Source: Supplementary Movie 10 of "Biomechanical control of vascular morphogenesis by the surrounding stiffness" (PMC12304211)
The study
The authors grow human umbilical vein endothelial cells (HUVECs) in a microfluidic chip, where they sprout into a fibrin-collagen gel as branches that can form a lumen. They ask how lumen development, branch elongation, pericytes and the surrounding matrix relate to each other.

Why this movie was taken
Extra hydrostatic pressure (about 40 Pa) was loaded into the inside of growing branches, held for 3 h and then released; on some chips the cycle was repeated. This movie belongs to the second cycle. It is a single-panel, grey differential interference contrast (DIC) time-lapse of endothelial branches. The printed clock runs from -180 min ("No pres.", no added pressure) to 360 min ("Release"); zero is presumably the second loading. The frame count suggests about 5 min between images. In the matching figure, red lines mark the trajectory of the tip endothelial cell, which was tracked by its nucleus; the movie's red overlay is probably the same, but this is not stated. Scale not given.

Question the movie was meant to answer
How do the tip cell and the branch behave before, during and after a second round of added internal pressure?

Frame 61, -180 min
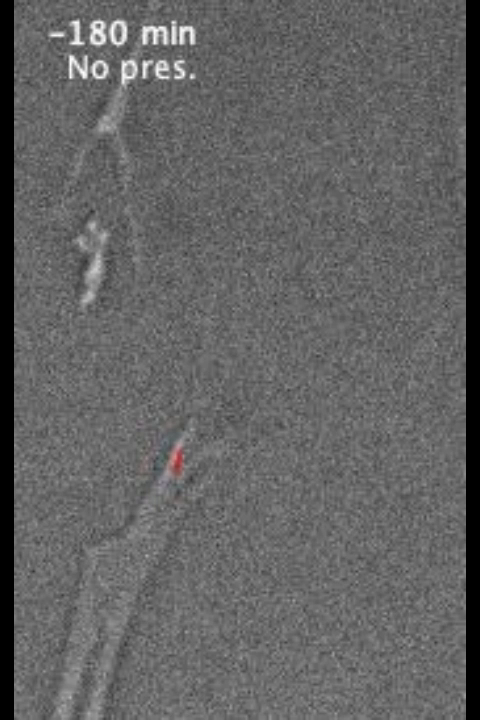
An endothelial sprout is invading the fibrin-collagen gel, led by a tip cell that pulls on the matrix while the cells behind it form the stalk. In sprouting generally, the tip cell extends filopodia, grips fibres through integrins, clears a path with proteases and moves forward by actomyosin traction. Stalk cells follow, held together by VE-cadherin junctions, and can open a lumen between them. A lumen brings fluid pressure close to the tip, where it could push the front forward, stretch the wall or change how the cells pull. The experiment will test this by raising the internal pressure by about 40 Pa. These cells have probably been through one loading already, so this baseline may carry some memory of it.

For now, with no added pressure, the branch is elongated and polarised. It narrows from a broad stalk to a slender leading process just beyond the red mark, which probably sits on the tip-cell nucleus, and a fainter second process diverges beside it. Further back, the stalk shows two pale strips with a darker gap, which could be lumen walls or two cell strands; DIC alone cannot decide. Ahead lies a separate forked cell, probably another endothelial cell or branch end, and a compact, irregular body that may be a rounded or dying cell. One frame cannot show whether the tip is advancing.

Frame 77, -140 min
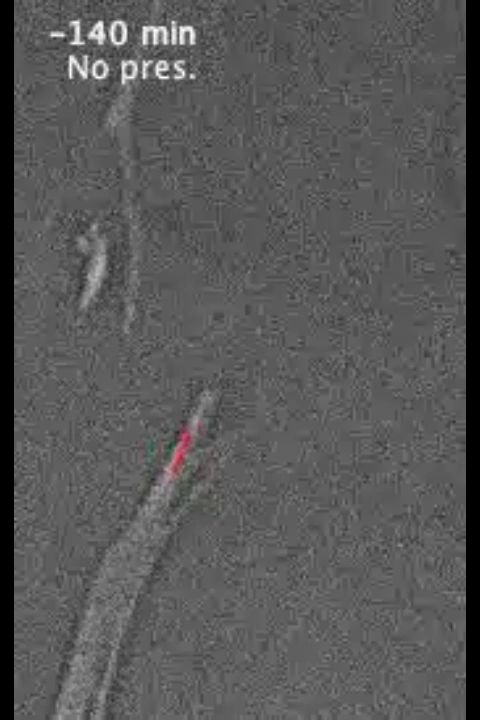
Without added pressure, the sprout is already moving forward under its own power, probably by traction at the tip. The red mark has lengthened along the branch axis while its rear end stays put, so it reads as an accumulating trajectory of the tip-cell nucleus rather than the nucleus itself, as I first suggested. The gain is modest and is drawn in two additions, at -165 and -150 min; if the cell was tracked every 15 min, these show net advance but cannot time its steps. The leading process also reaches further ahead, while the side process remains faint.

Behind the tip, the stalk loses its angular shoulder and becomes a smoother, straighter taper. Stalk cells may be retracting a lateral protrusion, or being drawn into line by tension from the front. The gap between the pale strips has narrowed, through cell rearrangement, lumen narrowing or a focus change.

The forked cell ahead loses one arm and extends the other toward the sprout. Favouring one protrusion is typical of polarising endothelial cells, but attraction between the two is not shown. This unpressurised advance is the baseline for judging the loading.

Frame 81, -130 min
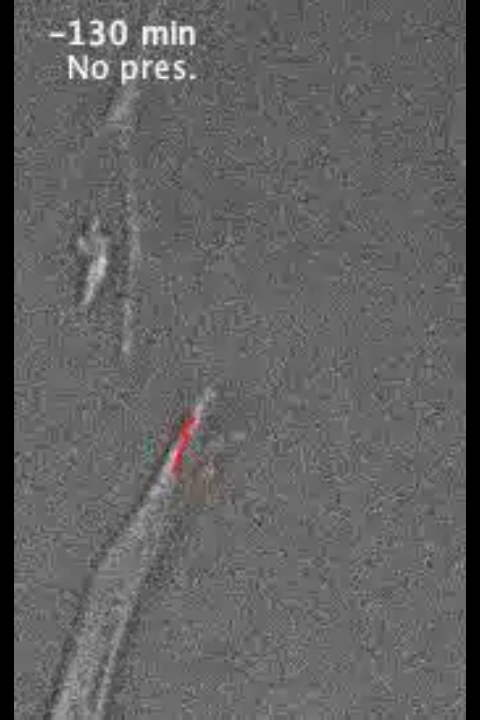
The tip cell may be bringing its body forward into a leading process that has stopped gaining ground. The trajectory lengthens once, at -135 min, on the same 15-min spacing as before, so it reports the net advance since -150 min rather than a five-minute step. The end of the process barely moves meanwhile, so the distance between tracked point and front shrinks. This fits the two-stage advance known from cells migrating in 3D gels, in which a protrusion anchors first and actomyosin contraction then draws the nucleus up behind it; adhesion and contractility are not visible here. The side process is harder to make out, so the cell may be withdrawing it in favour of the main one, although compression blurs that spot.

The cell ahead extends its process further toward the sprout within the first five minutes, then holds. A gap remains, so no contact has formed.

The stalk's angular shoulder is visible again, so the smoothing I described was temporary or a focus effect, and is weak evidence for tension from the front.

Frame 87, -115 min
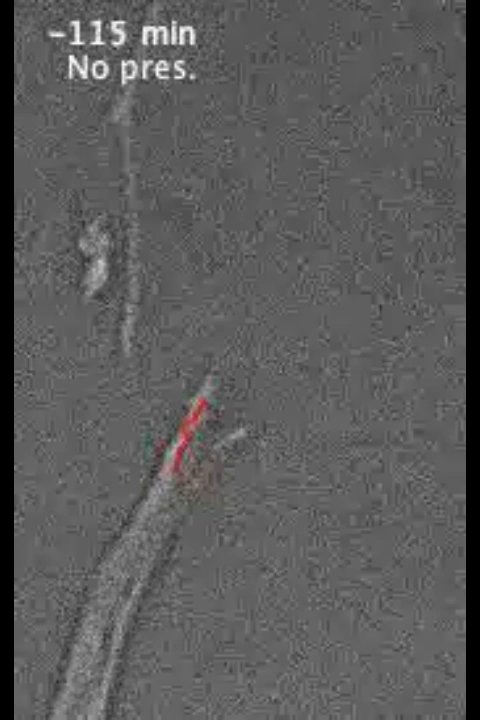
The tip cell keeps advancing while still probing in two directions. Its trajectory gains once, at -120 min, which again fits a 15-min tracking interval and so says nothing about whether the advance is smooth or stepwise. By the end, the main process also reaches slightly further, so front and tracked point have both moved ahead. Protrusion followed by actomyosin-driven translocation of the nucleus remains a likely mechanism, but alternation between the two cannot be read from a track this sparse.

The side process appears, fades and returns as a distinct thin spike. My suggestion that the cell was withdrawing it now looks wrong: it persists, and either its extension or its visibility in DIC fluctuates. Keeping a second protrusion could let the cell sample the matrix before committing to a path, or later seed a branch.

The stalk's shoulder sharpens briefly and then softens again, so its outline fluctuates even without added pressure. The cell ahead holds its position, with no contact. The irregular body beside it loses its tapered end and becomes more compact, consistent with a rounding or dying cell, but not proof of either.

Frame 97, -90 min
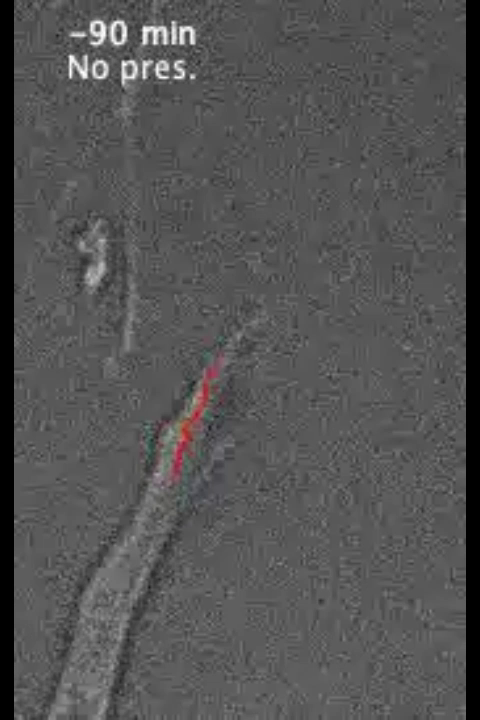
The tip cell seems to have settled on one direction, withdrawing its side process before pushing the main one forward. The side process lengthens until about -105 min, then shortens, leaving only a faint trace near its base by -95 min. The main process, almost static until -100 min, then extends markedly over the last ten minutes. This order suggests competition between protrusions, perhaps for a limited pool of actin and membrane or through Rac-driven polarity, though a process leaving focus could look similar. The side process therefore did not persist, as I had suggested, or seed a branch.

The trajectory gains at -105 and -90 min, by similar modest amounts. With a point every 15 min, these are net advances between samples, and the track cannot say whether the nucleus moves before, after or together with the front.

In the stalk, the dark gap between the pale strips fades, through cell rearrangement, lumen narrowing or focus. The leading process now passes beside the neighbouring cell's end without contact, weakening the idea of attraction.

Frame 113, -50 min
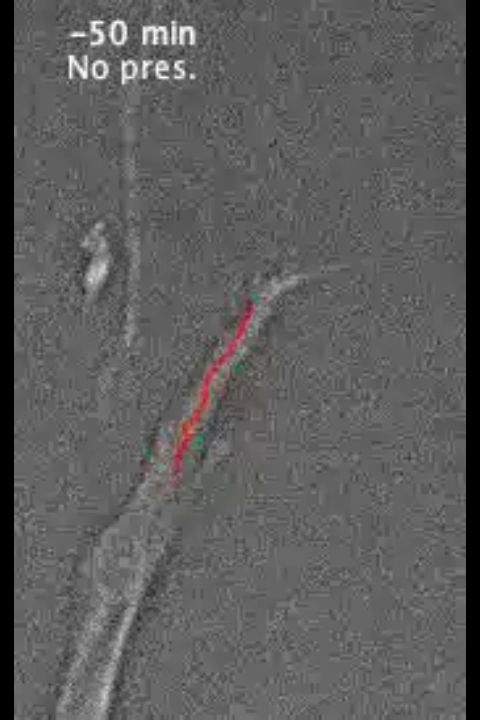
The tip cell speeds up and then steers its front onto a new path, still without added pressure. The tracked point moves only a little between -90 and -75 min, then roughly three times as far by -60 min; when within those 15 min it moved is not resolved, and no later point falls in this interval. The leading process had already reached further ahead by -70 min, so the faster advance fits protrusion followed by nuclear translocation, perhaps as a stiff nucleus squeezes past a constriction in the gel. By -60 min the process bends away from the neighbouring cell, and by -50 min it has grown into a long, thin extension, possibly guided by a matrix fibre.

My view that the cell had settled on one direction was premature: the side process regrows from -70 to -60 min, then leaves only a stub as the main process elongates. This again suggests competition between protrusions.

In the stalk, the paired pale strips and darker gap return behind a rounded outline, perhaps a reopening lumen or a stalk-cell nucleus, although focus could contribute.

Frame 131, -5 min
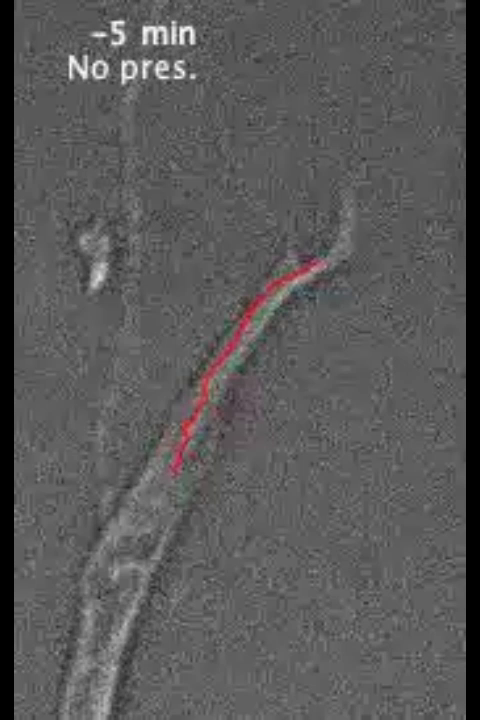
The tip cell is moving its body into the path its leading process opened, while the front turns again. The thin extension thickens by -35 min, then sends a new, sharply angled process ahead between -30 and -15 min. The trajectory follows the earlier bend, so the probing front sets the route and the cell body follows, probably along matrix fibres or through proteolysed gel. A short side spike at the bend shrinks by -20 min, and a stub is visible again at the end.

The trajectory gains at -45, -30 and -15 min, the 15-min spacing it has kept from the start, so these are tracking points and not bursts of movement. The steps are similar to each other and roughly half the size of the one ending at -60 min: the advance has become slower and steadier.

The neighbour's faint strand now approaches the stalk's shoulder; contact is unresolved. By -5 min, darker compartments crossed by a bright boundary appear further forward in the stalk, perhaps an advancing lumen, a cell border or a focus change. All this precedes loading, so later turning or advance alone would not demonstrate a pressure response.

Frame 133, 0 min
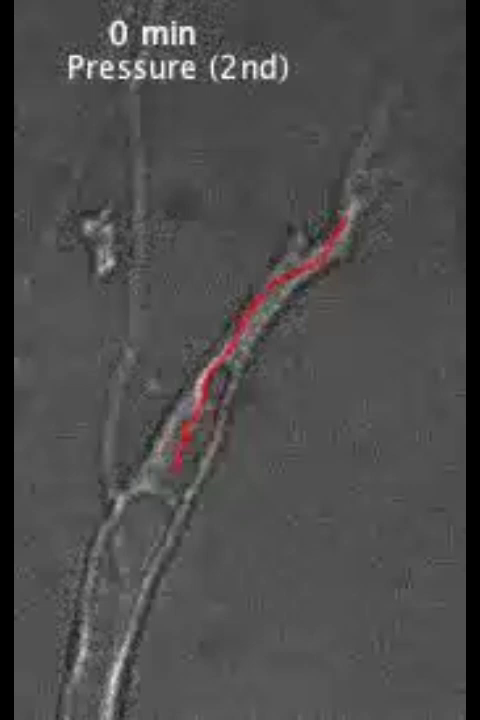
The branch now enters its second loading with what looks like a lumen ending behind the tip cell. Two sharp walls enclose a clear space, closed ahead by a curved boundary near the start of the trajectory, well forward of the boundary seen at -5 min. This strengthens the lumen reading over two separate cell strands. Pressure could have pushed fluid forward and opened the space, but the stalk's outer width is the same as before loading, and the whole field changes at once: the background grain drops more than threefold and the image darkens. Changed imaging conditions may therefore explain much of the new detail.

The tip cell's leading process reaches much further, but its added length is faint and could have been hidden by the earlier grain. The trajectory turns into the angled path the process had opened; this step covers the 15 min since -15 min and is no larger than the one before -60 min. Neither is a clear pressure response. A side spike persists at the bend.

The neighbour's strand now appears to meet the stalk's shoulder, suggesting contact, though overlap in depth remains possible.

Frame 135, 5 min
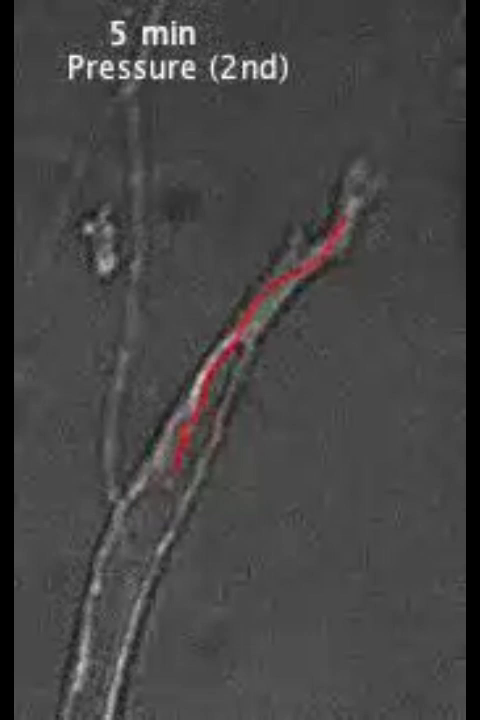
Within five minutes of loading, the branch shows no sign of ballooning, and the tip cell begins to lose its far reach. The faint far end of the leading process disappears, leaving a short, blunt front; retraction or defocus could explain this. The long reach I noted at loading is therefore weak evidence of pressure-driven protrusion. The trajectory has no new point, so it says nothing about the tip cell's body.

The curved boundary that closed the stalk's clear space fades to a faint trace at about the same place, while the two walls run on beside the trajectory before converging. If pressure had driven the lumen front forward, the boundary should have shifted. In zebrafish, blood pressure expands lumens into tip cells through inverse membrane blebs (PMC7603353), but here a cell border or lumen end slipping out of focus is likelier. The stalk's outer width is unchanged. In other on-chip sprouts, a larger internal pressure of about 1.2 mmHg (160 Pa) widened branches immediately (PMC9098626); the smaller load here has not done so yet.

The neighbour's strand still meets the shoulder, making contact more plausible, although its sharpness also changes.

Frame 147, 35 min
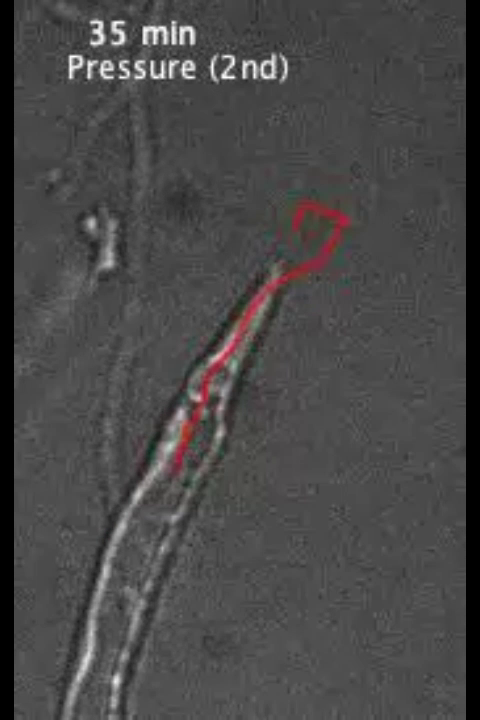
Under sustained pressure, the tip cell stops advancing and pulls its front back. Its main process is clearly shorter by 10 min and keeps shortening to a bright, blunt end; by 25 min it has withdrawn behind the bend. The side spike lasts until about 30 min, then nearly vanishes. In wound angiogenesis, intraluminal pressure stretches endothelial cells, and the raised membrane tension displaces TOCA F-BAR proteins from the leading edge and weakens Arp2/3-driven protrusion (PMC9098626). Something similar, or ROCK-driven contraction, may act here. Focus also drifts, blurring the neighbour's strand, but the stepwise shortening favours real retraction.

The trajectory hooks toward the side spike at 15 min, then turns back at 30 min, ending ahead of any visible cell body. It may therefore follow a leading tip or an out-of-focus cell, so my nuclear reading is uncertain.

Internal boundaries stand out again in the stalk at 15 and 25 min, the latter closing off a long compartment just behind the trajectory's start, and rounded compartments appear later, possibly vacuoles or cell borders. The lumen has therefore probably not extended far into the tip. The outer width of the stalk is still unchanged.

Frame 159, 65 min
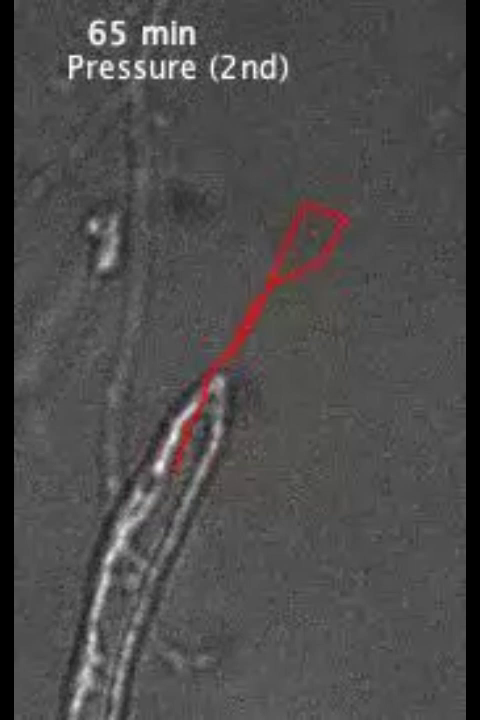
The tip is now in sustained retreat under pressure, retracing the path it had opened rather than merely stalling. The branch end shortens at every step, fastest over the first ten minutes, and becomes blunter. This makes defocus a poor explanation. Actomyosin contraction, loss of front adhesions or tension-suppressed protrusion could all contribute, but a delayed retraction independent of pressure is not excluded.

The trajectory closes its loop and is back on the branch axis at its 45-min point, then doubles back over itself with the retreating end. It therefore now follows the leading end more closely than any visible nucleus.

Pale material along one wall shifts rearward, suggesting that cell bodies are drawn back as well as the process. By 65 min the walls meet in a rounded end around a clearer space, perhaps a lumen nearing the tip; the stalk is at most marginally wider than at loading. Further back, a thin process appears beside the stalk by 45 min and later forks. It could be a stalk-cell protrusion, which would mean that protrusion is not suppressed everywhere, but a narrow gap separates it from the wall, so it may belong to another cell.

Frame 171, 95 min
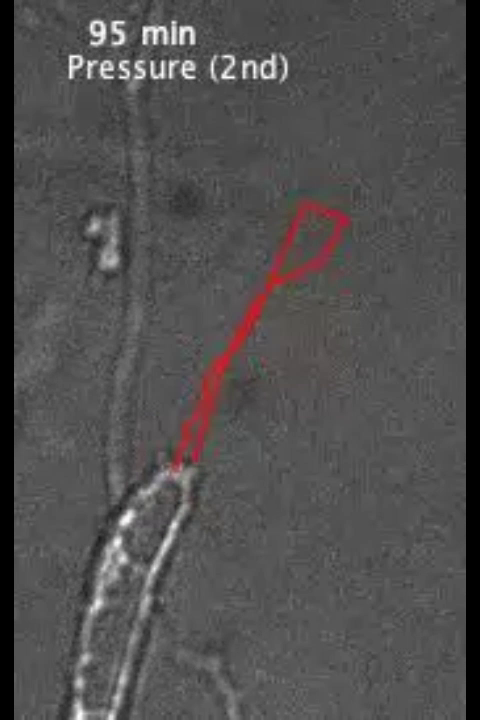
The tip has now given up essentially all the ground it gained since -180 min, although internal pressure should push it outward. The end shortens steadily until about 85 min, then slows, and the trajectory runs back almost to its starting level. Contraction, or loss of grip on the gel combined with suppressed protrusion, must therefore outweigh any forward push; neither force nor adhesion is visible here.

As it shortens, the branch also begins to widen: the stalk behind the tip is roughly 5–10% broader than at loading, after half an hour or more without change. Pressure may be slowly stretching the wall, or cells drawn back from the tip may be thickening it. The stalk shoulder, where the neighbour's strand still meets it, hardly moves, so the distal cells seem to fold back onto an anchored stalk. The smooth wall becomes beaded and scalloped by 90 min, perhaps as bunched cell bodies. A broad clear space now lies directly behind the blunt end, strengthening the case for a lumen reaching the tip, though a boundary crosses behind it.

The thin process beside the stalk looks longer by 90 min, through growth or refocusing; which cell it belongs to is unclear.

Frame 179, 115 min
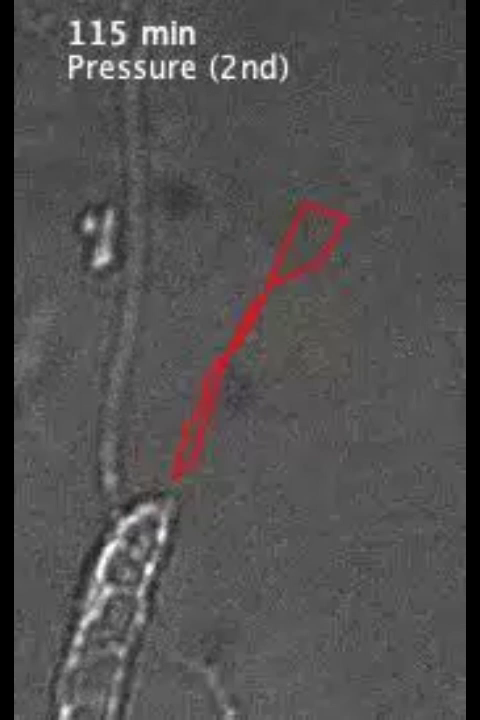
The branch is now losing more than it gained: its leading end slips behind the start of the trajectory, still under pressure. The retreat is slow until about 110 min, then takes a slightly larger step. The trajectory lags and no longer meets the end, so it is too sparse to time individual steps.

The stalk keeps broadening as it shortens, to about 15% wider than at loading. This fits a wall yielding slowly to internal pressure, with stretched cells that protrude less, although cells packed in by the retreat would also thicken it.

A sharp partition crosses the branch by 100 min and shifts rearward with the front, so the distal segment seems to be drawn back largely as a unit, probably by contraction or weakened adhesion. The partition could be a cell border, or the front of a lumen lying behind the tip cell. By 115 min the distal segment looks granular and subdivided, which could mean it is cell body or contains vacuoles. That weakens my view that the clear space was a lumen reaching the tip.

An apparent gap opens between the shoulder and the neighbour's strand. The cells and strand shift sideways together at 115 min, so that movement is not the branch's own, but the gap still suggests that any contact was weak, or only overlap in depth.

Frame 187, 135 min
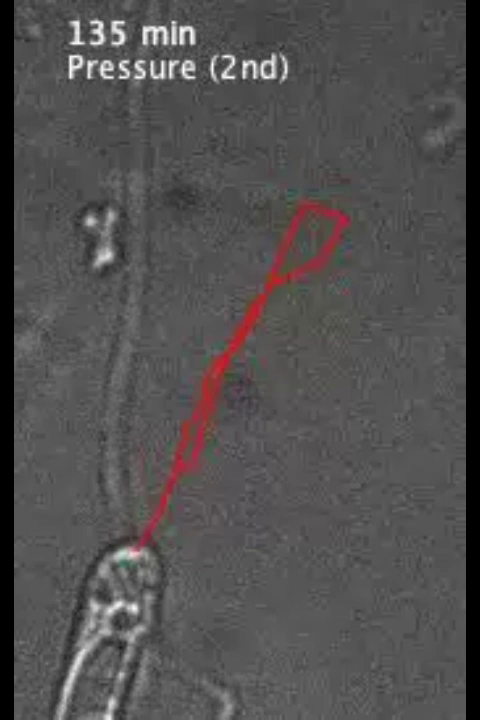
The tip is now compacting as it retreats, changing from a slanted, tapered end into a rounded cap. The leading end moves back most in the first five minutes and hardly at all in the last five, while the partition behind it shifts much less. The distal segment therefore shortens, which corrects my view that it was drawn back largely as a unit. Its slightly broader front fits a tip cell rounding up as it loses grip and cortical actomyosin contracts, although internal pressure could help swell it.

By 135 min, two smooth walls flank a clear space ending behind this granular cap, with a small ring-like compartment between them. This favours a lumen closed off by one or more tip cells; the ring could be a vacuole, a lumen pocket or a cell border.

The trajectory advances only at 120 and 135 min, each time meeting the leading edge, which supports 15-min tracking of the front rather than a visible nucleus. The side process beside the stalk persists, so protrusion is still not lost everywhere.

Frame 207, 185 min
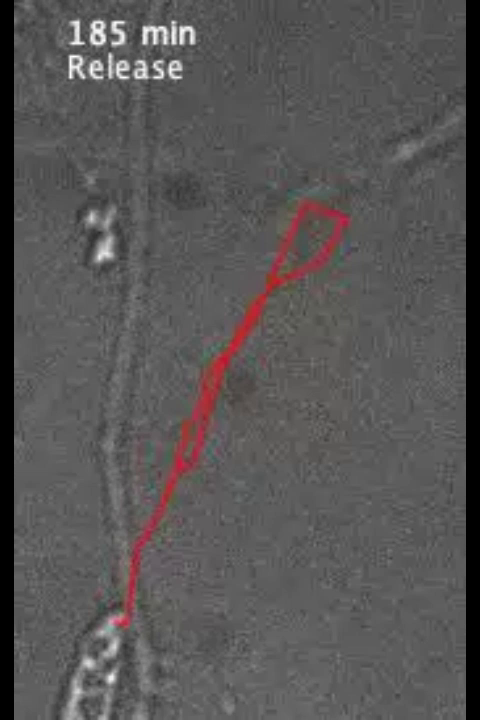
The tip ends its retreat with an abrupt collapse while still under pressure, then stabilises, and the stalk narrows when the pressure is released. The rounded cap recedes gradually until 160 min; within the next five minutes it drops back further and becomes a narrow end around one ring-like compartment. The tip cell probably lost its grip along one flank, letting contraction draw that side in, although cell rotation is possible. Because this precedes release, it is not simple deflation. The end then holds to 185 min, so the pause also began before release.

The stalk behind it stays wide at first, narrows somewhat with the collapse, and drops a further 10–20% or so between 180 and 185 min, as pressure is released. Elsewhere, pressurised on-chip sprouts also shrank immediately on release (PMC9098626). This prompt narrowing suggests that pressure had been holding the wall stretched, although the image also blurs slightly.

The process beside the stalk persists to 180 min and fades by 185 min. The neighbour's strand now runs on past the branch, so the apparent contact was probably overlap in depth, and the side process may arise from this strand rather than from the stalk.

Meanwhile another cell or branch extends a thin process into the gel until about 165–175 min, which then becomes fainter. The chip therefore still supports protrusion, but whether that cell is under pressure is unknown.

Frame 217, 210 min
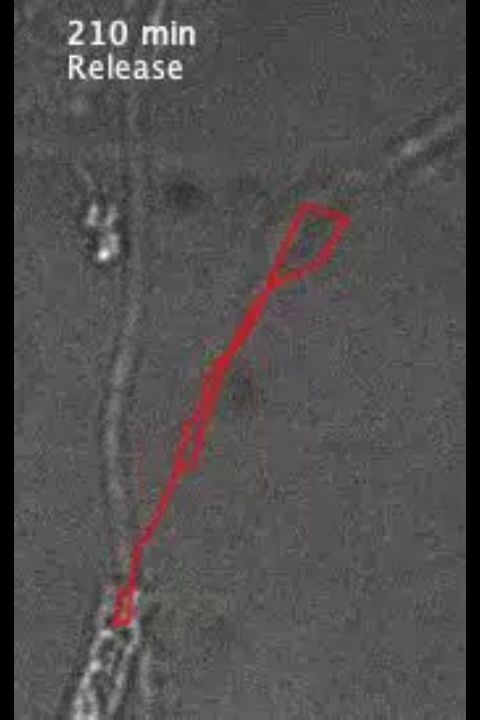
The tip cell reverses direction soon after the pressure is released, pushing a small new front back into the gel. The end edges forward by 190 min, advances further by 195 min, then roughly holds. It also changes from a narrow, slanted cap into a broader, squarer front, re-extending along the flank that had collapsed. The stalk behind stays narrow until about 200 min, then partly widens again by 210 min as this flank fills out. Deflation would narrow the branch, not broaden its tip, so active spreading is likelier, perhaps because lower membrane tension lets Arp2/3-driven actin protrusion resume. In other pressurised on-chip sprouts, cells likewise began to protrude and re-elongate on release (PMC9098626). However, the retreat had paused about 20 min before release, so spontaneous recovery is not excluded, and the gain is tiny compared with the ground lost.

The trajectory turns forward at 195 min and sideways at 210 min, again 15 min apart, supporting my sampling reading.

Behind this front, two walls now meet at an arched boundary around a clear space. The earlier ring may have been this lumen end or a tip-cell border seen in a narrower view. The lumen thus seems to persist without added pressure, still capped by a tip cell.

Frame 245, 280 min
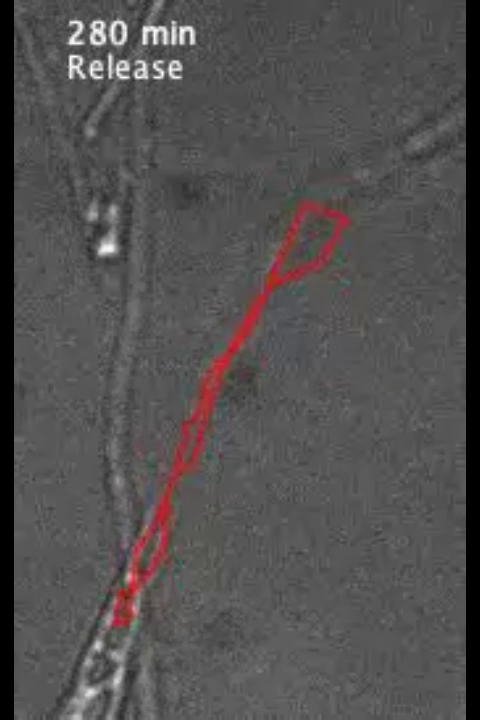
With pressure off, the tip cell turns its small spreading front into directed invasion, sending out a slender process by 225 min. At first this angles away from the old path. It is straighter and firmer by 245 min, and the trajectory follows it, then curves back onto the earlier route by 270 min. The cell has regained almost a third of the ground lost, so the recovery I called tiny is now sustained. This fits protrusion resuming as membrane tension falls, though spontaneous recovery remains possible without an unreleased control.

Rejoining the old route suggests that the gel keeps a trace of the first invasion, probably aligned fibres or a proteolysed channel, although neither is visible.

The square cap becomes a taper, so the tip cell repolarises and probably pulls on the gel again. The lumen-like compartment stays behind, so the process advances without a visible lumen front moving up with it.

Far ahead, another cell extends a process from about 265 min; its pressure exposure is unknown.

